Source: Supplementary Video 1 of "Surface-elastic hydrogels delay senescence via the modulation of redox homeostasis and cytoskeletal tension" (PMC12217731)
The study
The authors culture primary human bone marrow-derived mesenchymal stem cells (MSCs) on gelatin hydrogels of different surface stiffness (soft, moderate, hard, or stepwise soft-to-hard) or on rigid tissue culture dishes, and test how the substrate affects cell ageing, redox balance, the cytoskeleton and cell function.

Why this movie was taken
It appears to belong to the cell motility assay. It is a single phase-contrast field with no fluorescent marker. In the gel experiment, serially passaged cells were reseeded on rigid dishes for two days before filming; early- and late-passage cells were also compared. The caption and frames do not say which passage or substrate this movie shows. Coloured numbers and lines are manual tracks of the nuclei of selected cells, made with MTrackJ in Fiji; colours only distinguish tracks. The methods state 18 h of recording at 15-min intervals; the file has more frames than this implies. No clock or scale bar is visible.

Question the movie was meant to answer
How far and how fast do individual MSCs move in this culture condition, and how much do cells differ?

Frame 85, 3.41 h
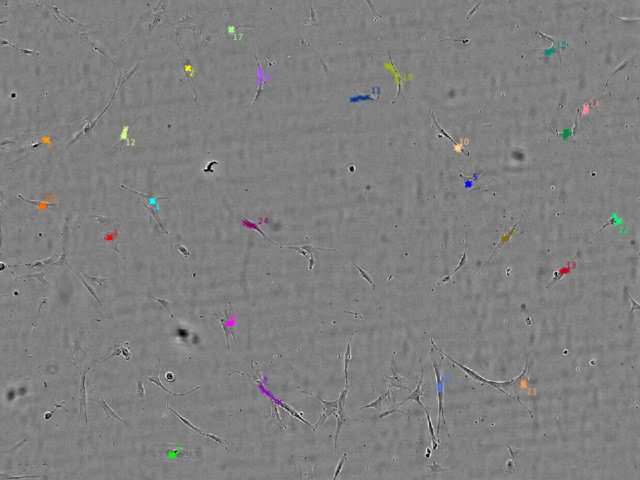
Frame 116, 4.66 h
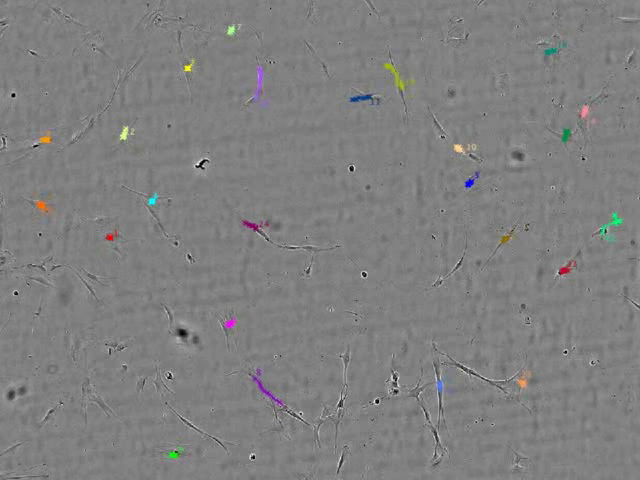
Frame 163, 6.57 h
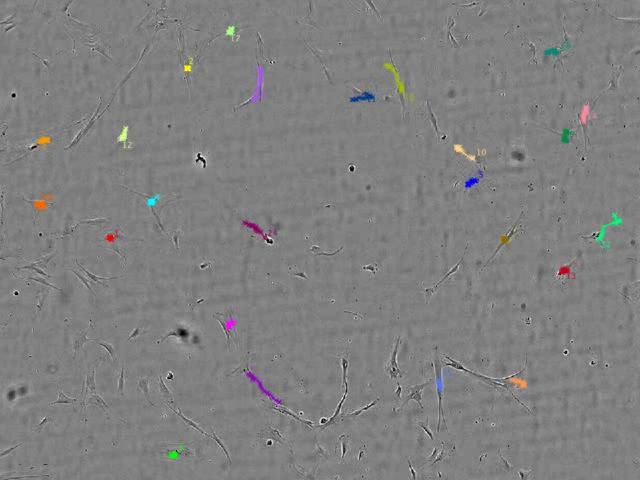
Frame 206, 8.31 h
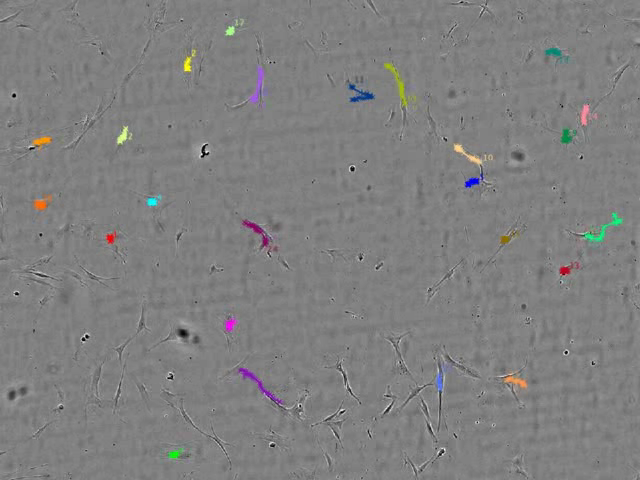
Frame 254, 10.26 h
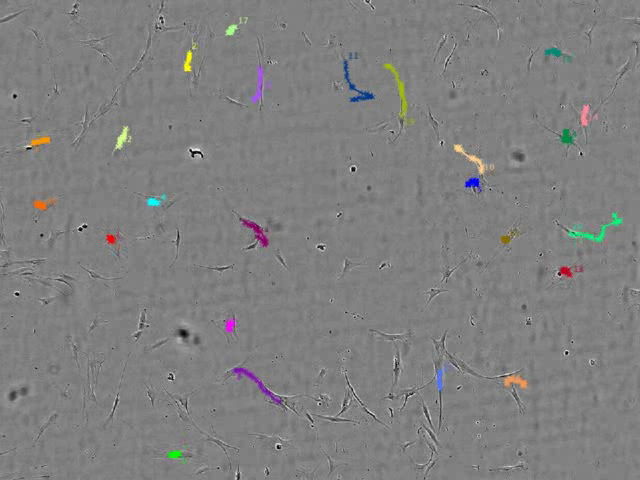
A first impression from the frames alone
Two MSCs that stayed joined for hours part and then divide within about an hour of each other, possibly as unseparated sisters. Seen: from about 2.5 h the spindle has a second lump at its lower end. It stays one long object until about 9.3 h and is two separate spread cells by 10.26 h, with no rounding beforehand. The lower cell becomes a sphere by 12.20-12.32 h and the upper by 12.97 h. Both give two bodies, so four cells lie there by 14.88 h. Known: sister cells often have correlated cell-cycle lengths. Inference: the joined pair could be sisters born before filming that remained attached, which would explain both the late parting with no mitosis and the near-synchronous divisions. My notes read the pair only as overlapping neighbours. Chance, or a shared local cue, is also possible in a field with many divisions.

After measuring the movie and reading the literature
Two touching stem cells divide an hour apart
One pair of stem cells that already overlapped when filming began stayed end to end for about ten hours, drew apart, and then divided roughly an hour apart, a coincidence the many other divisions in the same field would produce by chance; whether the two are sisters cannot be told from the film.

Whether the two cells are sisters cannot be tested: they already overlap in the first image. This is one pair in one movie.

The reader saw a real sequence and dated parts of it wrongly. The movie's 445 frames hold only 74 distinct 15-minute images. The long cell below tracked cell 15 is not one cell gaining a lump at 2.5 h. Two lumps overlap inside one compact outline from the start, pull apart at about 1.9 h and are distinct bodies from 2.2 h. They then lie end to end, their centres drifting from 14 to 32 pixels apart and back to 21. The strand between them has more texture than the median control strip at all 40 images measured, though not always more than every control. Both spread and the thick link goes by about 10.5-10.9 h. The lower cell rounds at 12.1 h and the upper at 13.05 h, and each yields two daughters. Neither divides earlier in the film.

Is the one-hour gap special? I listed 44 divisions by eye; coloured tracks hide some others. Of all pairs, 9-12% divide within three to four images of each other. Of 34 pairs closer than 50 pixels, four fall within three images, where shuffled times give 3.2 (p = 0.39); at least one is expected in 97% of shuffles. The test would usually notice six extra synchronous pairs but not two, so the case needs no special cause, which is not proof that none exists.

Are they sisters? Of 16 births on camera, ten show a readable parting, at about 1.5-4 h, and none of the ten lasted 5 h; six could not be read and some may last longer. The target pair kept contact for about ten hours. In much sparser marrow stromal colonies, sisters are about ten body lengths apart when they divide (PMC13473582). On the other side, I infer from published cycle times and correlations that a one-hour gap is perhaps 2.5 times likelier for sisters than for strangers. I put touching sisters at about 0.22, a persistent bridge at 0.04 and unrelated neighbours at about 0.7. Phase contrast cannot distinguish a bridge from overlapping tails.

The source paper uses this assay only for migration distance and speed (text searches, Figs. 5, 6, S18). Twins dividing together are already described in human marrow stromal cells (PMC6447157). The finding is ordinary; a nuclear and midbody marker over a full cycle would settle kinship.

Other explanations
1. Sisters born before filming that stayed touching or re-touched, not cytoplasmically joined (about 0.22). For: overlapped at k0, a sister-like gap, no mitosis while joined. Against: no birth seen; contact of at least 10 h exceeds all 10 readable known-sister cases, though 6 of 16 were unreadable. With a 20 h cycle they would have been about 8 h old at k0.
2. Sisters joined by an unsevered bridge (about 0.04). For: texture above the median control at all 40 images; a thin thread at times by eye. Against: no midbody marker, so a bridge cannot be told from overlapping tails or a retraction fibre; the thread at k49-k51 is not resolved by the profile; the bodies slide from 14 to 32 px and back to 21 px, which two crawling cells would also do.
3. Contact or a local cue synchronising neighbours (about 0.03). Against: 4 of 34 close pairs, 3.18 expected, p = 0.39. Power for a few pairs is low.
4. Repeated or blended frames, or floating debris, mimicking the divisions (below 0.01). Against: both events show rounding, cleavage and respreading over many distinct images.

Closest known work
Nearest: PMC6447157 (opened by passage), human BMSC twins filmed every 15 min. Same: some twins divide at nearly the same time, others not; 'asynchronous' means differing by more than 0.27 d, and contacts did not differ between the two classes. Differs: known birth, no prolonged joining described in the passages read.
PMC13473582 (opened by passage): human BMSC colony lineages. Same: near-synchronous divisions of related cells, positive kin correlations inferred. Differs: known lineages; sisters a median 0.43 mm apart at the end of their cycle, and the authors think contact an unlikely cause.
PMC7594744 (opened by passage): mouse ES sisters stay linked by cytoplasmic bridges long after division, with correlated fate timing. Differs: cell type, bridges examined by tubulin imaging and FRAP.
PMC6299096 (opened by passage): sister intermitotic times correlate at 0.73 in a colon cancer line; shared fates not due to proximity.
PMC9822260 (opened by passage): interdivision correlations across cell types including mouse fibroblasts.
What is left as new: only that one pair of unknown kinship kept contact for about 10 h before dividing an hour apart; no new principle.

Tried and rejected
Looked for a mitosis or an incoming cell between k0 and k9 to settle kinship: neither is seen, because the overlap precedes filming. Space-time clustering of 44 divisions at radii of 30-100 px: no excess at any radius, p = 0.34-0.94. Power by injection: too low to exclude a few synchronous pairs. Line profile for a residual thread at k48-k53: not resolved. Candidate rounding events in Videos 5 and 3: too few clear divisions and much debris, so no pair test.

